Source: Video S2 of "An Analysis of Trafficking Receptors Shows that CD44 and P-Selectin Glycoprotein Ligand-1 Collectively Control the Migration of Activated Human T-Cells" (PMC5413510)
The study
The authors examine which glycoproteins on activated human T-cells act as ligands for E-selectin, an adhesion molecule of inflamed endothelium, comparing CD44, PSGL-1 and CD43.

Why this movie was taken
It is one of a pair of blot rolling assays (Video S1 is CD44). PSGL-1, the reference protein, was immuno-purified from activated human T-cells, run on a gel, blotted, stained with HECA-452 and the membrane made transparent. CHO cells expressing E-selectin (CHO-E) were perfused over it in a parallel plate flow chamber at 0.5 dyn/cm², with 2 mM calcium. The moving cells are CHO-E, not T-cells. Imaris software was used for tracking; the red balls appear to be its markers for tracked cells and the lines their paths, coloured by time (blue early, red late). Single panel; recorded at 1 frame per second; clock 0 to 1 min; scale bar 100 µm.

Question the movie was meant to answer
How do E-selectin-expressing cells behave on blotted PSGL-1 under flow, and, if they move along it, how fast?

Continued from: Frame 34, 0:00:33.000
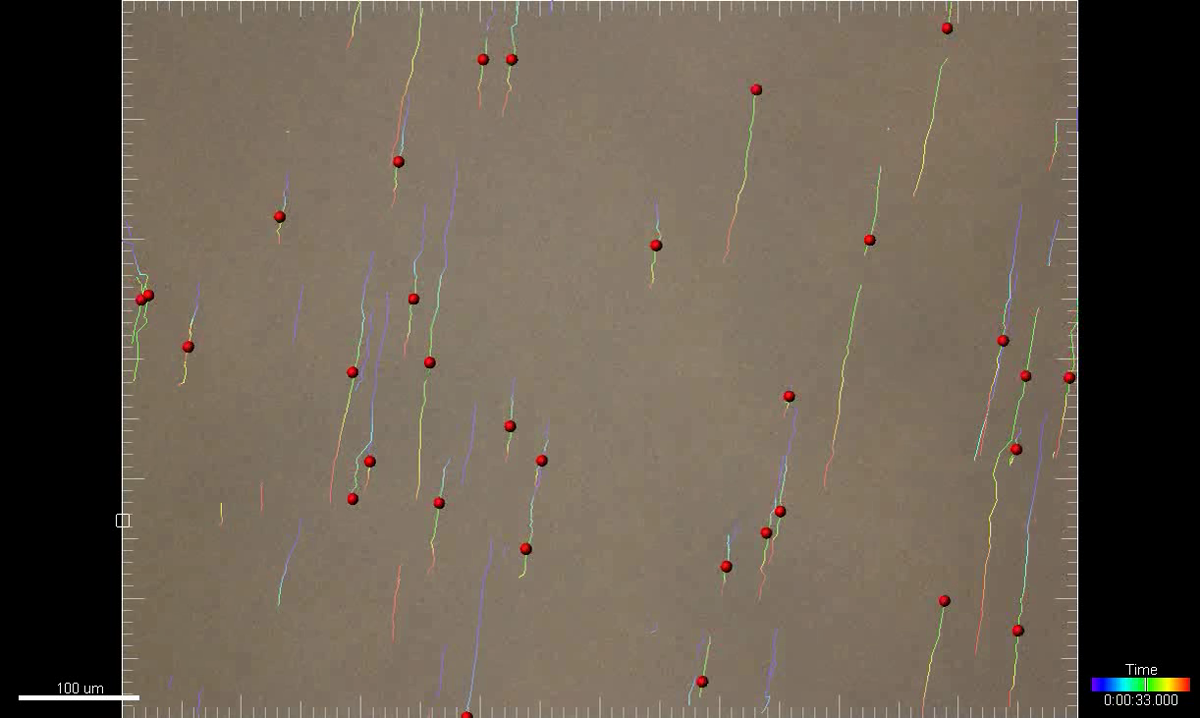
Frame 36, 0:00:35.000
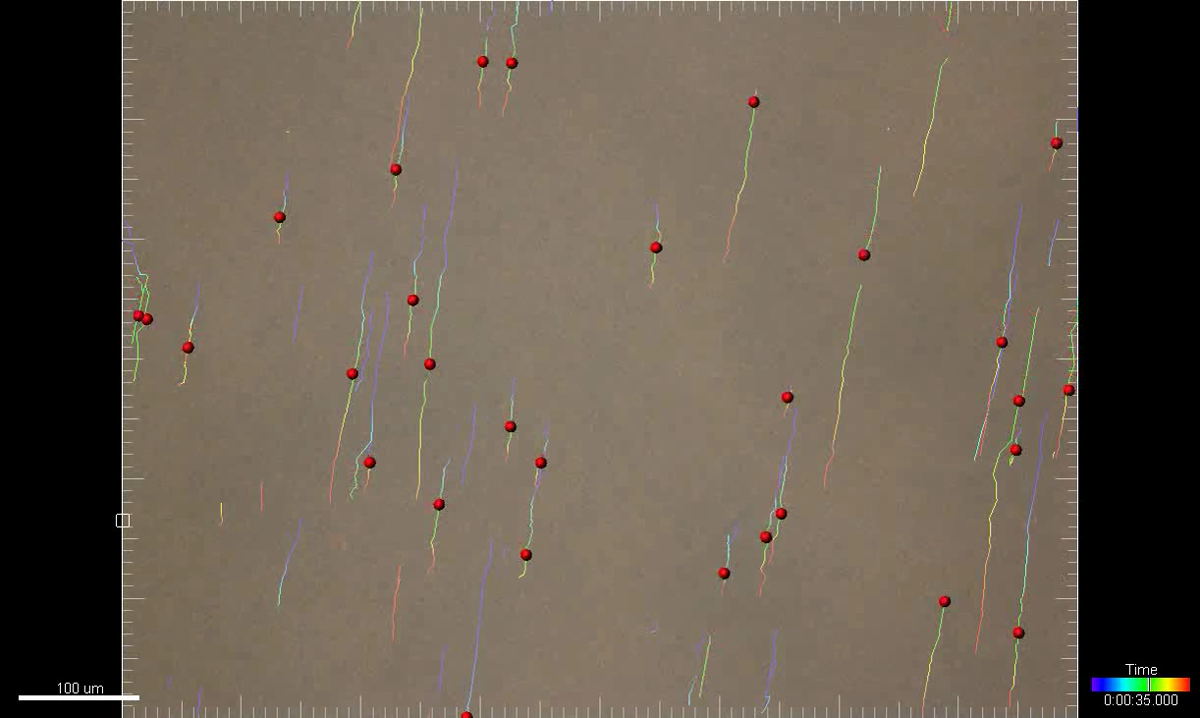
Most CHO-E cells keep a firm grip on PSGL-1: more than a dozen move no more than about 2–3 µm in two seconds. Part of this holding is shared across the field. Between 34 and 35 s about 20 of 29 cells advance less than 1 µm, as most also did at 10–11, 18–19 and 26–27 s. Independent E-selectin bonds would not keep an eight-second beat, so varying drag, perhaps from the pump, or uneven frame timing probably contributes. Two rollers brake in that second, one from about 16 to 4 µm and another from about 10 to 2 µm, so new bonds need not be the only cause. An edge cell does the reverse, going from about 3 to 7 µm, so the flow has not stopped.

Two markers less than a cell width apart shift downstream together by about 13–20 µm, nearly all in the first second. They are probably cells in contact slipping as a unit, though the tracker may be splitting one cell, since only one marker shows at 34 s.

A cell near the downstream edge moves about 13 µm before being lost at its path's end, a probable detachment. A nearly still cell also ends there, so loss need not follow visible acceleration.

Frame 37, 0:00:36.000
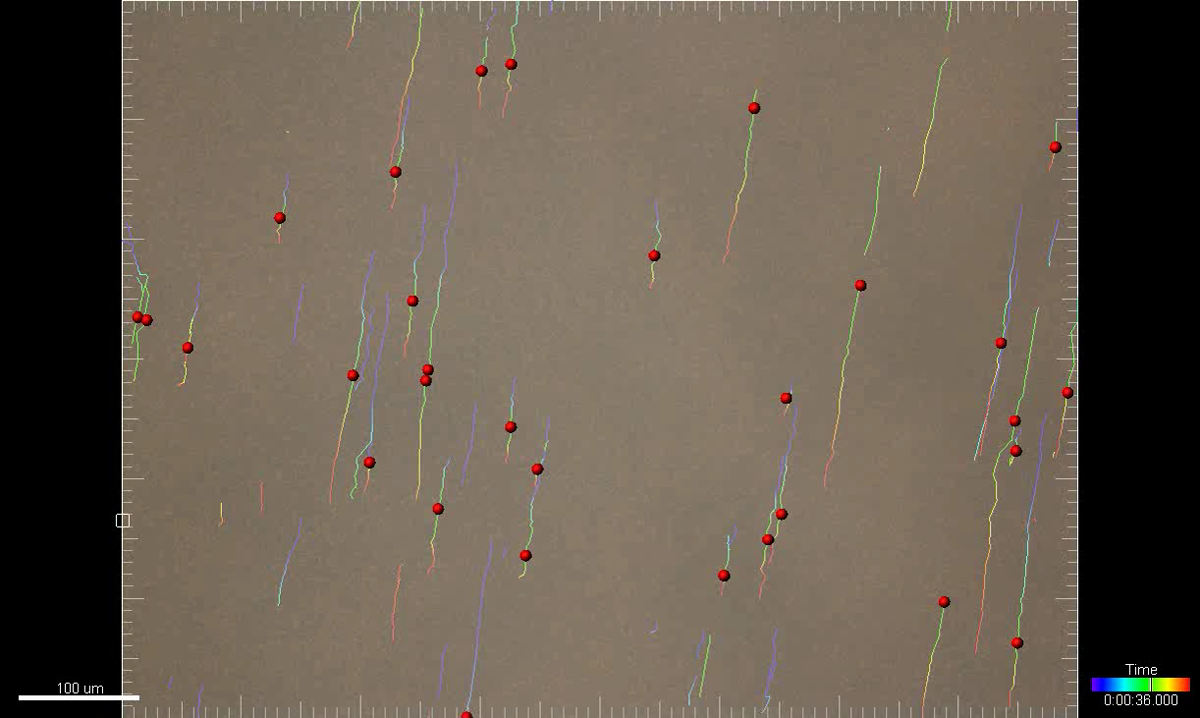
Grip on PSGL-1 holds for most CHO-E cells: about 18 of 29 move no more than about 2 µm in this second, including the close pair that slipped together between 33 and 35 s, so that slip was followed by renewed firm holding.

A few cells are held more weakly under the same drag. One near the side advances about 17 µm and closes to roughly 26 µm behind a neighbour that hardly moves; its drawn path bends around that neighbour, so contact may soon deflect it. Several others move 4–9 µm.

One cell is lost at its path's end while another starts a path about 26 µm downstream, almost in line. This is probably one cell slipping and being caught by new E-selectin–PSGL-1 bonds, although separate detachment and capture remain possible. A second new marker lies only about 10 µm ahead of a roller whose path ends nearby, so the tracker may be dividing one cell rather than recording a capture.

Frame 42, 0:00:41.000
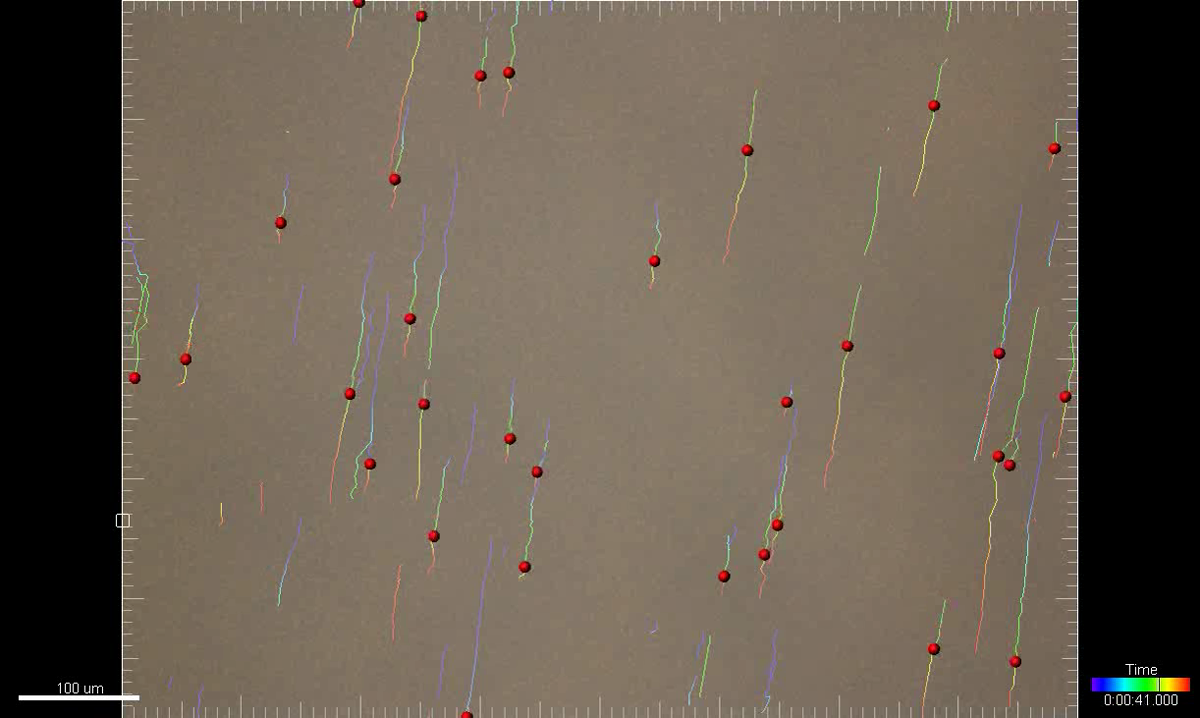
Cell contact now competes with E-selectin–PSGL-1 bonding. The roller expected to meet its slow neighbour closes to about 15 µm behind it within one second and then nearly stalls for two. It next steps about 9 µm sideways and lies alongside, as expected if the neighbour's body blocked it and flow then pushed it round. The neighbour shifts about 6 µm as the roller arrives but keeps its hold.

Elsewhere, the cell first marked at 36 s is almost fixed, slips at about 20 µm/s for two seconds, then brakes to about 3 µm/s, probably by re-forming bonds. Another rolls at a fairly even 5–12 µm/s, while at least ten move no more than about 5 µm in five seconds.

The close edge pair loses its firm hold and travels about 50 µm while flickering between one and two markers, which strengthens the case for one divided cell. Two cells enter from upstream. Another, marked at 37 s, is a new capture or a slip recaught from a path ending about 25 µm upstream.

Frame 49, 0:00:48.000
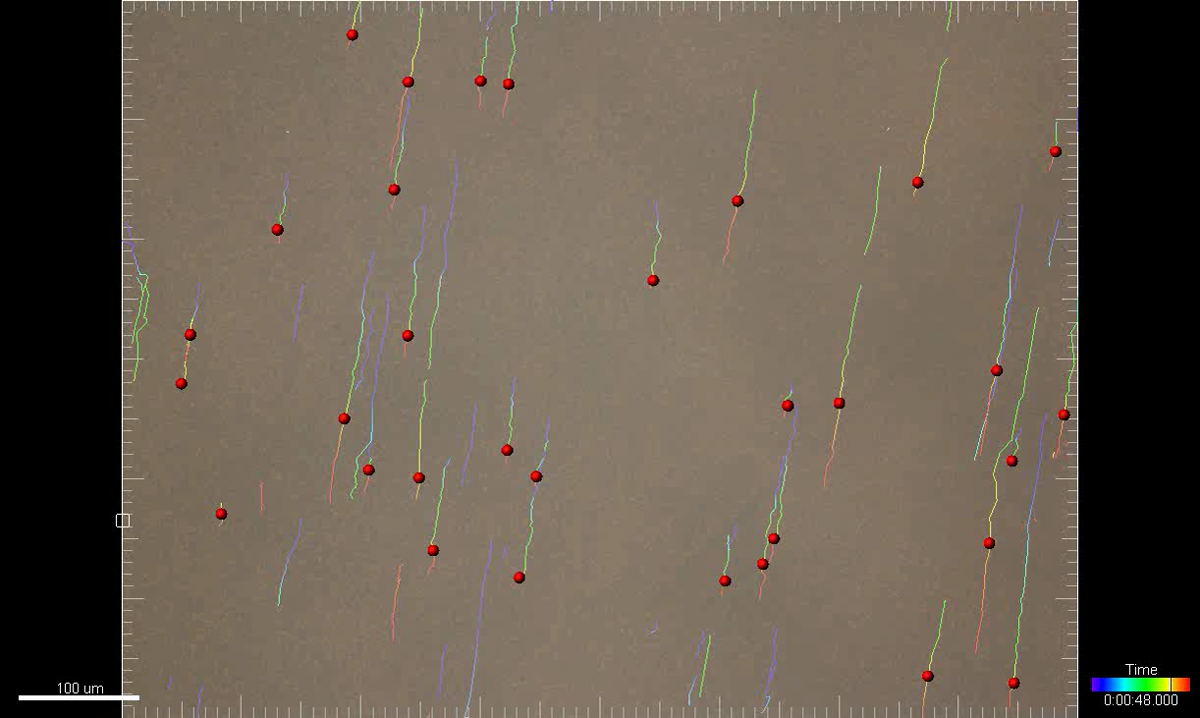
Contact with another cell probably held the obstructed roller back. It stays beside its neighbour for another second, then travels about 70 µm in six at roughly 5–15 µm/s. The neighbour, which had edged about 12 µm downstream since the roller arrived, lies about 7 µm back upstream once the roller has left, then hardly moves. Flow cannot carry a cell upstream, so the two bodies probably pressed on each other, or their closeness displaced the markers; either fits contact. Resumed rolling once clear supports steric blocking, though a chance cluster of E-selectin–PSGL-1 bonds could also have caused the stall.

Most CHO-E cells keep a firm grip: the median advance is about 13 µm in seven seconds, still near 2 µm/s, and seven cells move no more than about 5 µm. Another cell nearly halts for two seconds, then speeds up to roughly 13–21 µm/s but stays attached, as expected if it now has fewer load-bearing bonds.

The edge cell of the probable split pair holds still for three seconds, then is lost at its path's end, a possible detachment without visible acceleration. Two cells start new paths, probably as captures: one creeps at 2–3 µm/s, and the other stays still for its first second. Another leaves across the downstream edge.

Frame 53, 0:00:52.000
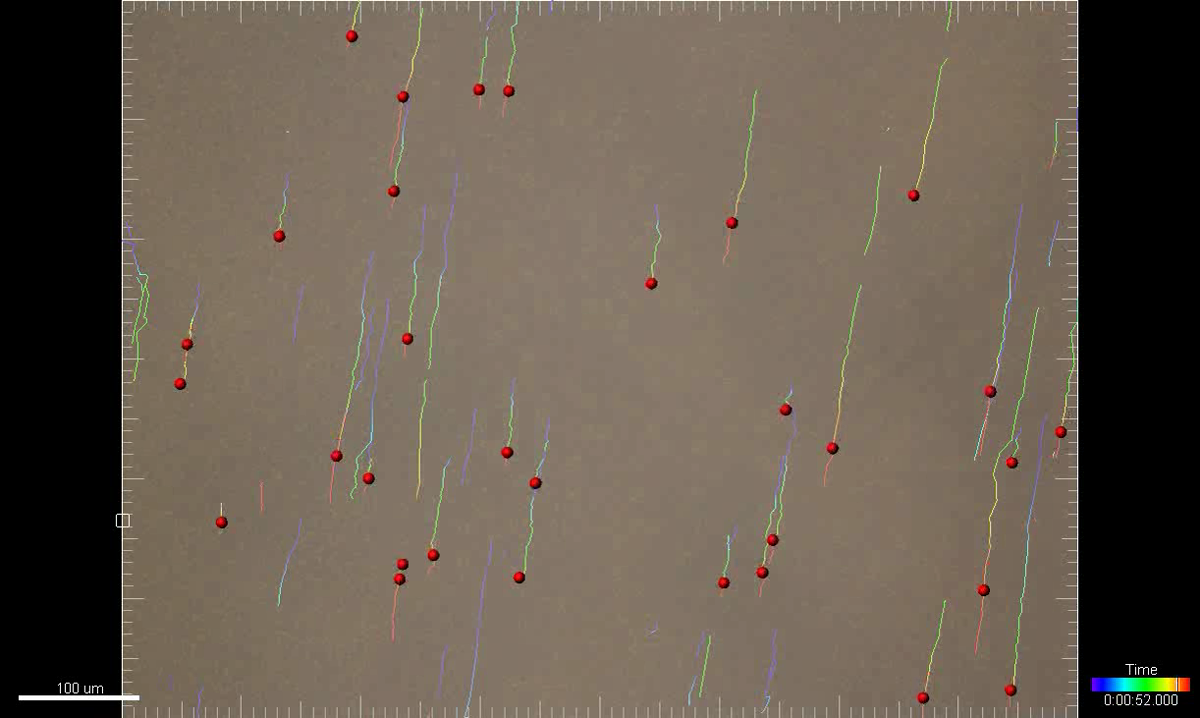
E-selectin–PSGL-1 bonding can stall a cell without help from a neighbour. The formerly obstructed roller, now well clear of others, advances only about 2–3 µm in two seconds, then rolls at roughly 17–21 µm/s. This weakens the 48 s inference that contact caused its earlier stall, although its sideways detour still supports some obstruction.

Another roller speeds up from about 9 to 19 µm/s, then brakes to a near halt, as expected when lost bonds are replaced. The median cell advances about 6 µm in four seconds, and about a dozen move no more than about 4–5 µm. Between 50 and 51 s, 26 of 33 cells move less than 1 µm, the next shared slowing on the eight-second beat. The freed roller still covers 17 µm in that second, so flow has not stopped, but lower drag or uneven frame timing probably adds to the pauses.

One cell pauses, then is lost at its path's end. Two markers about 12 µm apart appear about 55–70 µm downstream; a slip and recapture, fresh capture or both are possible. A near-still edge cell holds from 49 to 51 s and is lost at 52 s, possibly a brief tether.

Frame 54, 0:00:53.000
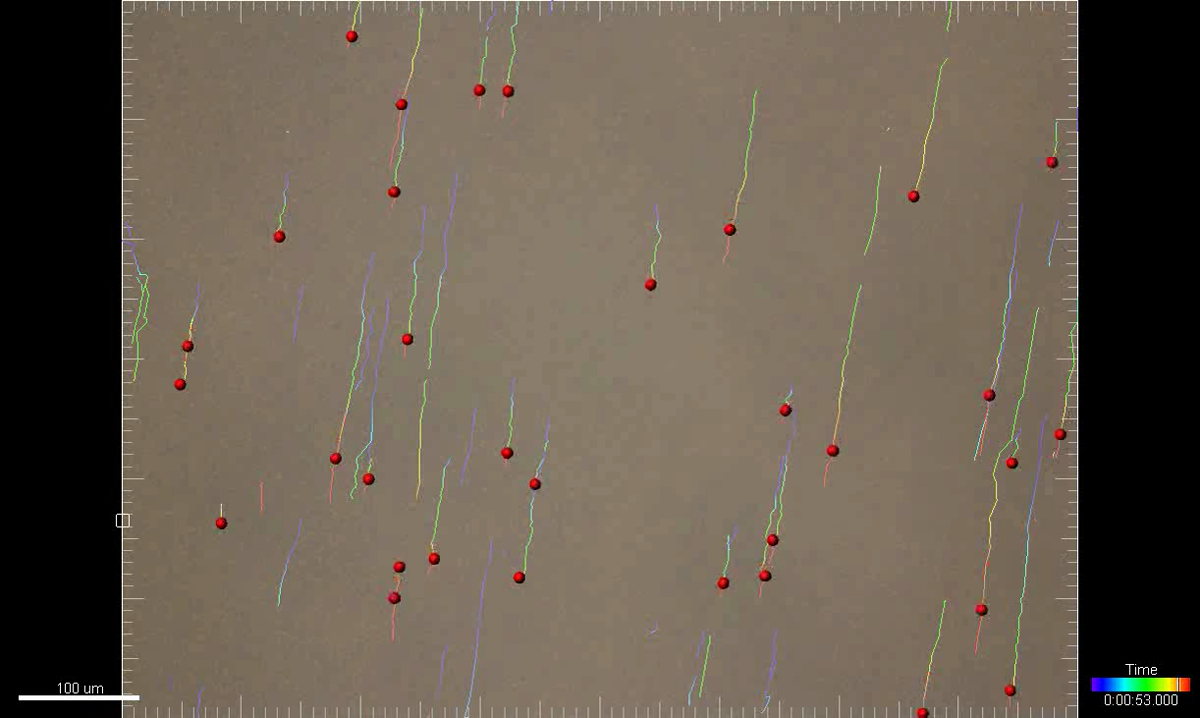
E-selectin–PSGL-1 bonds hold most CHO-E cells nearly still: about 27 of 32 advance no more than about 3 µm in this second. The exceptions show that flow is still pushing. The formerly obstructed roller covers another 16 µm, continuing its run at roughly 16–21 µm/s, and a cell at the downstream edge moves about 13 µm. Such sustained speed without loss fits a cell that keeps just enough short-lived bonds to stay at the surface, while its neighbours carry the same drag on more or longer-lived ones.

The two close markers that appeared downstream by 52 s are probably separate cells held unequally: one slips about 17 µm while the other moves only 3 µm, widening their spacing from about 12 to 26 µm.

A marker appears near the side edge, close to the end of a path begun much earlier, so this is probably a cell regained after a tracking gap rather than a new capture.

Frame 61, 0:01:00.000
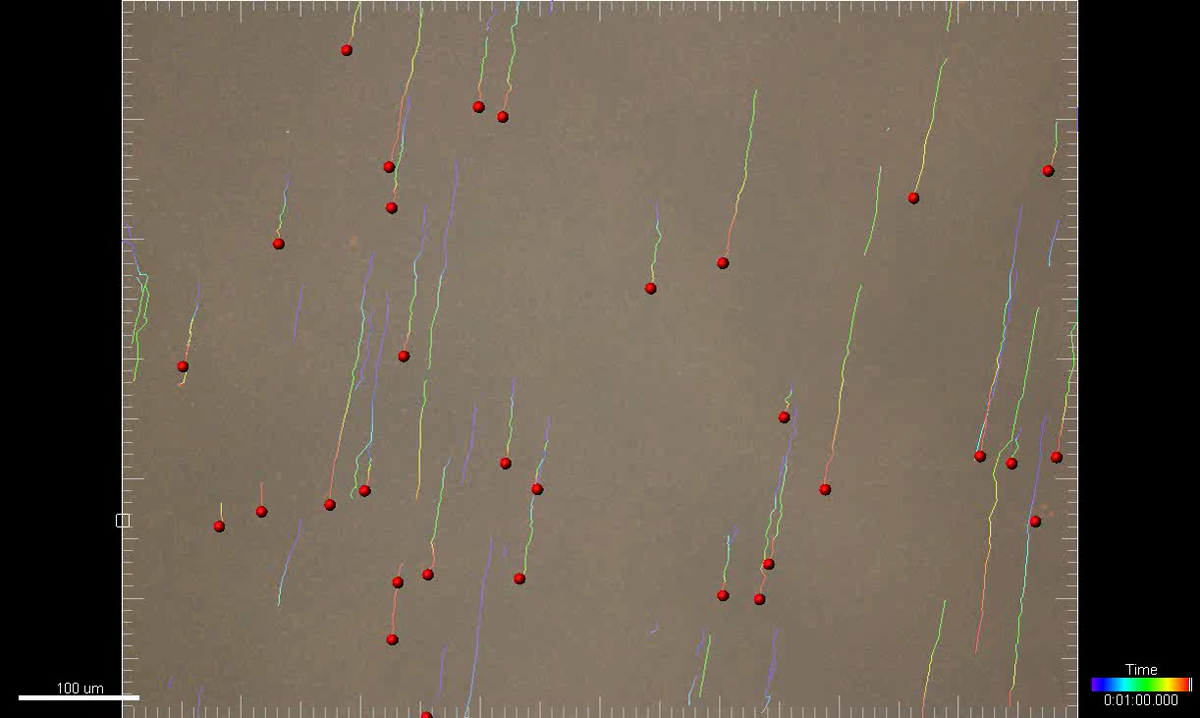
PSGL-1 from T-cells still supports slow rolling at the end of the minute: the median CHO-E cell followed throughout advances about 13 µm in seven seconds, again near 2 µm/s. Five move no more than about 3 µm, while two cover over 50 µm under the same flow. One of these slips about 29 µm in a second, slows to 4–8 µm/s and nearly stops, as expected if re-formed E-selectin bonds progressively share the load.

The formerly obstructed roller nearly stalls, moves about 16–19 µm/s for two seconds, then is lost at its path's end, a probable detachment. The close pair widens to about 48 µm, confirming separate cells.

Most cells slow together once more at 58–59 s, when 23 of 32 move less than 1 µm, eight seconds after the slowing at 50–51 s. Independent bond fluctuations would not keep this beat, so drag variation or uneven frame timing probably exaggerates some stop-and-go.

Three markers appear, two nearly still afterwards, so capture probably continues. Blotted PSGL-1 apparently needs no living T-cell to support rolling, although this movie lacks a ligand-free control.

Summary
E-selectin on CHO cells binds glycans on blotted PSGL-1, and calcium-dependent bonds form and break quickly enough for flow to move attached cells slowly downstream. From 0 s, cells were unequally held: some crept while others covered tens of µm under the same flow. By 10–12 s, nearly still cells, steady rollers and fast, weakly held cells coexisted, and one fast cell braked abruptly. Slips followed by recapture recurred, the longest about 50 µm in one second between 31 and 32 s. At 36–41 s, a roller stalled behind a slow neighbour, stepped sideways and moved on, though it stalled again later when alone. In the windows of four to seven seconds measured from 17 s onward, the median advance stayed between about 1.5 and 2 µm/s. Probable captures and detachments continued throughout, leaving many attached cells at 60 s. About every eight seconds, from 10–11 s to 58–59 s, most cells slowed together for one second, so uneven drag or frame timing probably exaggerates some stop-and-go.

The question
The movie answers this partly. CHO-E cells stay on blotted PSGL-1 and move slowly along it, consistent with selectin-mediated rolling. Comparing 0 s with 60 s, about 14 cells apparently followed throughout travel roughly 30–210 µm, or 0.5–3.5 µm/s, with a median near 1.2 µm/s. Shorter windows include faster cells that later leave, giving about 2 µm/s; brief slips reach tens of µm/s. The 12, 33 and 41 s frames show this intermediate progress. Tracking gaps make the numbers approximate, and cell rotation is not visible. The companion CD44 movie gives a similar typical step of about 1 µm per second, so these two recordings alone show no clear speed difference. Without calcium removal, blocking antibody or a ligand-free lane, specificity is not shown, and CD43 is not tested here.

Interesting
1. Grip differs persistently between neighbours. Two cells about 20 µm apart at 0 s end the minute having moved roughly 30 and 130 µm. E-selectin level per cell, or uneven PSGL-1, could explain this. The difference is fairly certain, its cause unknown. Image E-selectin fluorescence and HECA-452 density along each path, and see whether successive cells slow at the same sites.

2. Cells recover after long slips, especially the 50 µm one at 31–32 s. The cell may briefly lose all bonds yet stay near enough to rebind, or keep a few or a membrane tether. Slipping is likely, its mechanism uncertain. High-speed imaging with labelled membrane, at several calcium concentrations, would help.

3. Most cells slow together on an eight-second beat: 10–11, 18–19, 26–27, 34–35, 42–43, 50–51 and 58–59 s, when the typical one-second step halves from about 1.2 to 0.6 µm. The CD44 movie shows the same period, so the cause is probably instrumental. Stepper-driven syringe pumps are known to give unstable flow at low rates [PMC7231304]; uneven frame timing is the alternative, although some fast rollers still cover 15–17 µm in a slow second. The beat is clear, its source is not. Record free beads, pump pressure and frame timestamps, then reanalyse the pauses.

